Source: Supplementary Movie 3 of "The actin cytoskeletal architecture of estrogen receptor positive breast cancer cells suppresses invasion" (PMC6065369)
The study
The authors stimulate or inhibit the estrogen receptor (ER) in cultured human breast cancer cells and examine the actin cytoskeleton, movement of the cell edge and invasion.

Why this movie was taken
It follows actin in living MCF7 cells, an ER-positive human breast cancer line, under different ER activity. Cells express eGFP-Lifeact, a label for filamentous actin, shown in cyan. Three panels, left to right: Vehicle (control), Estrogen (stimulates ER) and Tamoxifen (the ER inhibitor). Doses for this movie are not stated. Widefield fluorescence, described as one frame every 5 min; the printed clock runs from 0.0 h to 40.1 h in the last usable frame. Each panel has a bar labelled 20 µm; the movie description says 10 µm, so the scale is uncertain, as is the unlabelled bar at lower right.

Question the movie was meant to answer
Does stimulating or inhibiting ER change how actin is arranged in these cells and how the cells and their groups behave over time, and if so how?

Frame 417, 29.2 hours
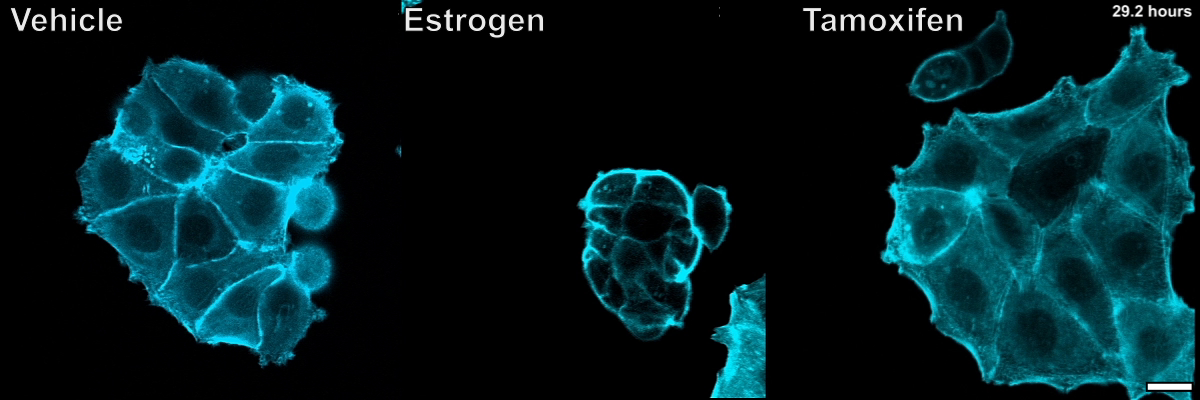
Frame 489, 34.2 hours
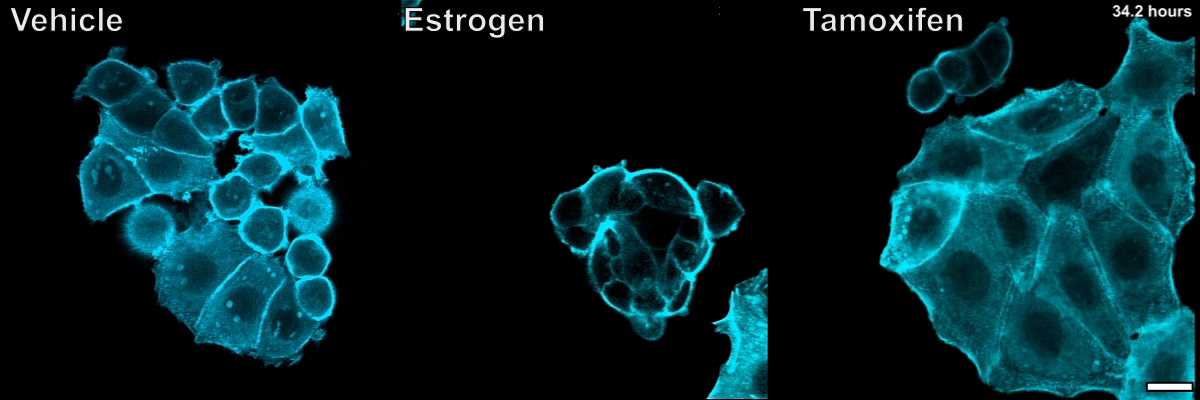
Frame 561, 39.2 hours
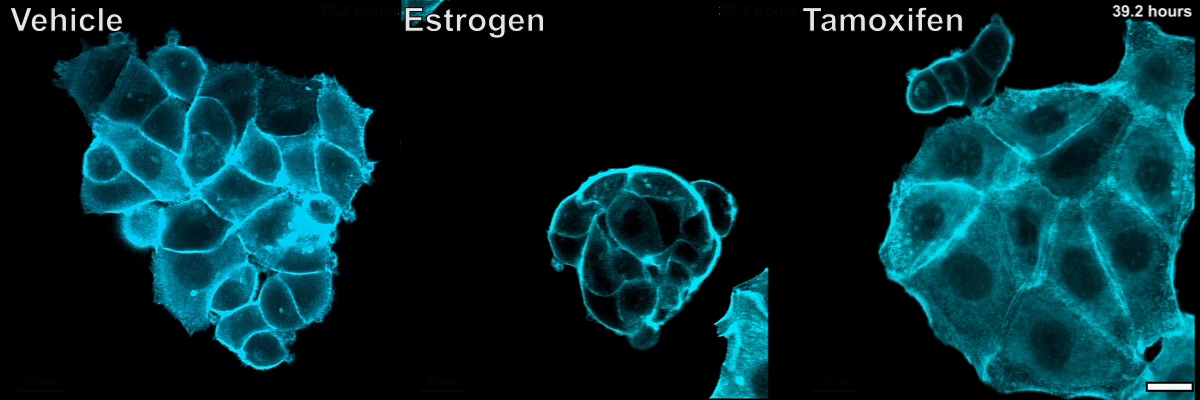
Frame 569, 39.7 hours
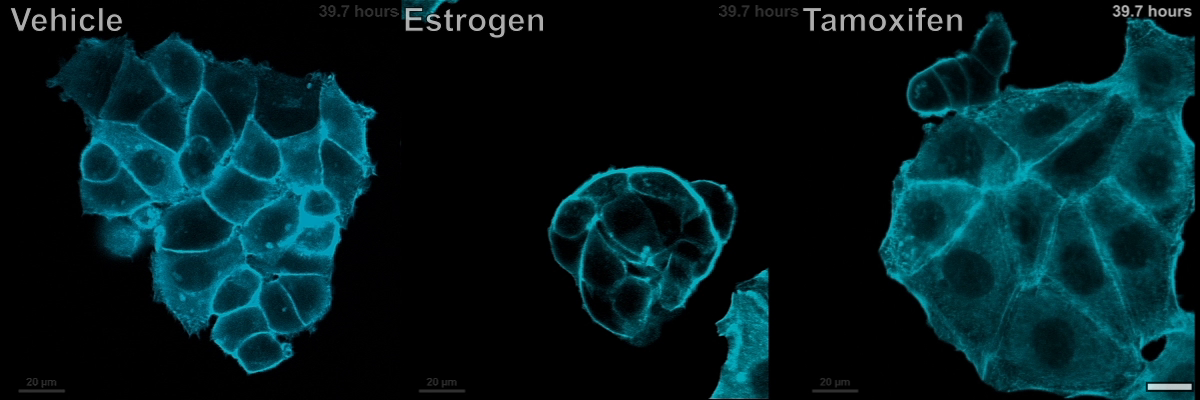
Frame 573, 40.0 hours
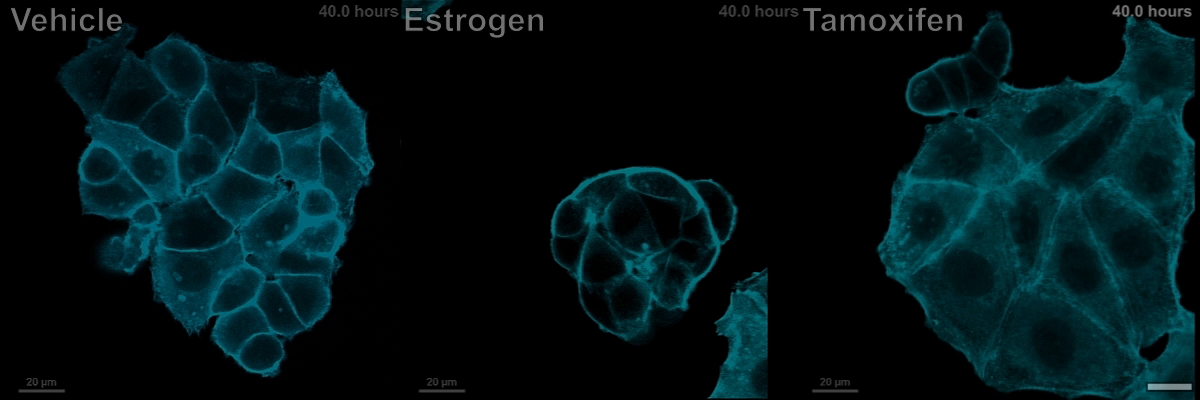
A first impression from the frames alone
Discrete Lifeact-bright bodies appear before rounding and are present again in probable daughters. Frames: a vehicle flank cell shows several bright blobs at frame 361 and is round by 378. A central cell has two bright bodies at 443 and is a ball by 460; small cells appear there by 489, and neighbouring cells carry conspicuous bright bodies from 509. Lower flat cells show them at 476-492, before one rounds by 525. The detached tamoxifen cell contains several at 427 and rounds by 443. Some become streaked or ragged by 542-558. The notes do not describe these bodies. Established knowledge: MCF7 cells can form intracellular lumina (vacuolar apical compartments) lined by actin-rich microvilli. Inference: apical membrane may be internalised as contacts and rosettes come apart and then partitioned at division. Macropinosomes, actin-coated endosomes, autophagosomes or Lifeact aggregates are alternatives. Single-focal-plane detection may create an apparent link to rounding.

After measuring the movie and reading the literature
Bright actin-label bodies often precede cell rounding
In one movie of living breast cancer cells, bright bodies about 2-4 micrometres wide labelled by an actin probe were usually more numerous shortly before a cell rounded up, but they also occurred in cells that stayed flat, and whether they cause, follow or merely accompany rounding is untested.

Untested first: no membrane marker, second actin probe, DNA label or z-stack exists for this movie, so what the bodies are, and why they accompany rounding, cannot be settled.

The bodies themselves are real. All 5 cells cited by the first reader (four vehicle, one tamoxifen) contain discrete Lifeact-bright spots, about 2-4 um wide, followed over many frames before rounding.

Their link to rounding is suggestive. Compared with their own state 4-8 h earlier, 9 of 11 tracked vehicle cells had more bodies in the last 2 h, one had fewer and one was a zero reading caused by a miss (p=0.017). Against cells not about to round at the same time, 7 of 10 had more and 3 had fewer (means 1.64 and 0.68, p=0.037). This is one colony with reused controls, and only the third detector shows it; two earlier, poorer detectors did not. It is not a strict signal: 0 of 2 early rounding cells viewed had bright bodies, and a flat vehicle cell and a tamoxifen colony cell carried bodies but never rounded in the movie.

The proposed mechanism, internalised apical membrane partitioned at division, is not supported. In the flank cell a body is present by frame 340, before its contacts open, and the tamoxifen cell has no rosette to dismantle. In the one division followed frame by frame, neither daughter has a bright body in plane at 482-485; granules then gather into one body each by 496-499. A second pair did not clearly repeat this. With a single plane, hidden inheritance remains possible.

Identity: 2 of 5 cells show a ring with a dark centre (350-351; 404-414), favouring an actin-coated vacuole or endosome. The other bodies look solid and one cell has a rod, so probe or stress-induced aggregates remain a close rival. Counts per cell are higher late than at 61-180, but not steadily so.

The nearest paper I opened, PMC13547361, describes actin-rich vacuolar apical compartments in MDCK cells and cites a 1993 report of them in MCF-7. An unopened abstract, PMC4102791, reports estradiol-regulated giant vesicles in MCF-7. Only the timing around division would be new.

The source paper uses the movie for cortical bundles and scattering. Fig. 2 and Supplementary Fig. 2 do not mark the bodies and cannot resolve them as displayed.

Conclusion: observation confirmed in 5 of 5 cells; association with rounding tentative; partition mechanism not supported; identity open. A confocal stack with ezrin or podocalyxin, dextran and a second actin probe through several divisions would decide.

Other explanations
Lifeact/actin aggregates or probe-, stress- or light-induced inclusions (about 35%). For: compact and very bright, a rod, more per segmented object late (0.13-0.26 at 61-180; 0.51-0.64 at 341-520), long-lasting round cells such as the flank cell (379 to about 540). Against: rings in 2 of 5 cells, fragmentation, early value 0.53 at 21-60 and fall to 0.38 at 521-560, so no steady build-up. No second probe: untested.
Autophagosomes, lysosomes or engulfed debris (about 10%). For: round, multiple, a granule-laden cell nearby. Against: no engulfment seen in cited cells. No marker: untested.
Pre-mitotic actin structure, e.g. centrosomal or mitochondrial actin (about 5%). For: more before rounding in 7 of 10 comparisons. Against: hours-long persistence and presence in cells that stay flat.
Focus or flattening artefact: about 5% for the bodies; about 30% for the enrichment, since neighbours differ in thickness and time is confounded with stage.
Intact partition at division: about 5%; 2 of 2 daughters of one closely followed division lacked bodies at first; the second pair was not followed closely enough.

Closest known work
Nearest OPENED: PMC13547361 (passages): MDCK vacuolar apical compartments, large organelles positive for F-actin and podocalyxin, lined with microvilli, formed on junction loss and delivered to new contacts; cites Vega-Salas et al. 1993 on such compartments in MCF-7 and T47D (title only seen in its reference list). Same: large internal actin-rich bodies, and MCF-7 in the cited title. Different: no marker here; the passages read do not follow bodies from before rounding into daughters. What is left as new: only their timing around rounding and division, in one colony.
Also opened: PMC6397297 (searched for aggregates, puncta, rods, inclusions; no match).
Not opened, abstract openings only: PMC4102791, 3-42 um vesicles in living MCF-7/T47D regulated by estradiol, possibly the same structures; PMC11076292, cycling actin wave on mitochondria; PMC1750924, aggresomes passing to one daughter.

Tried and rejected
First detector marked membranes and edge spikes; its whole-panel density showed no consistent rise in vehicle (2.87 per 10,000 px at 1-40, 1.82 at 521-560). Second per-cell count was saturated by texture and showed no clear pre-rounding rise in A or C, and a fall in B. One run gave no output. Third detector finds most bodies visible by eye but misses some and still marks texture in dim top cells and granules of a dying cell; cell H read zero despite visible bodies. The enrichment therefore rests on the third detector alone, chosen after the first two failed visual checks. The earlier wording that bodies re-form in 'the daughters' generally and 'synchronously' is withdrawn: it came from one pair, about half an hour apart. Other movies cannot test the finding.

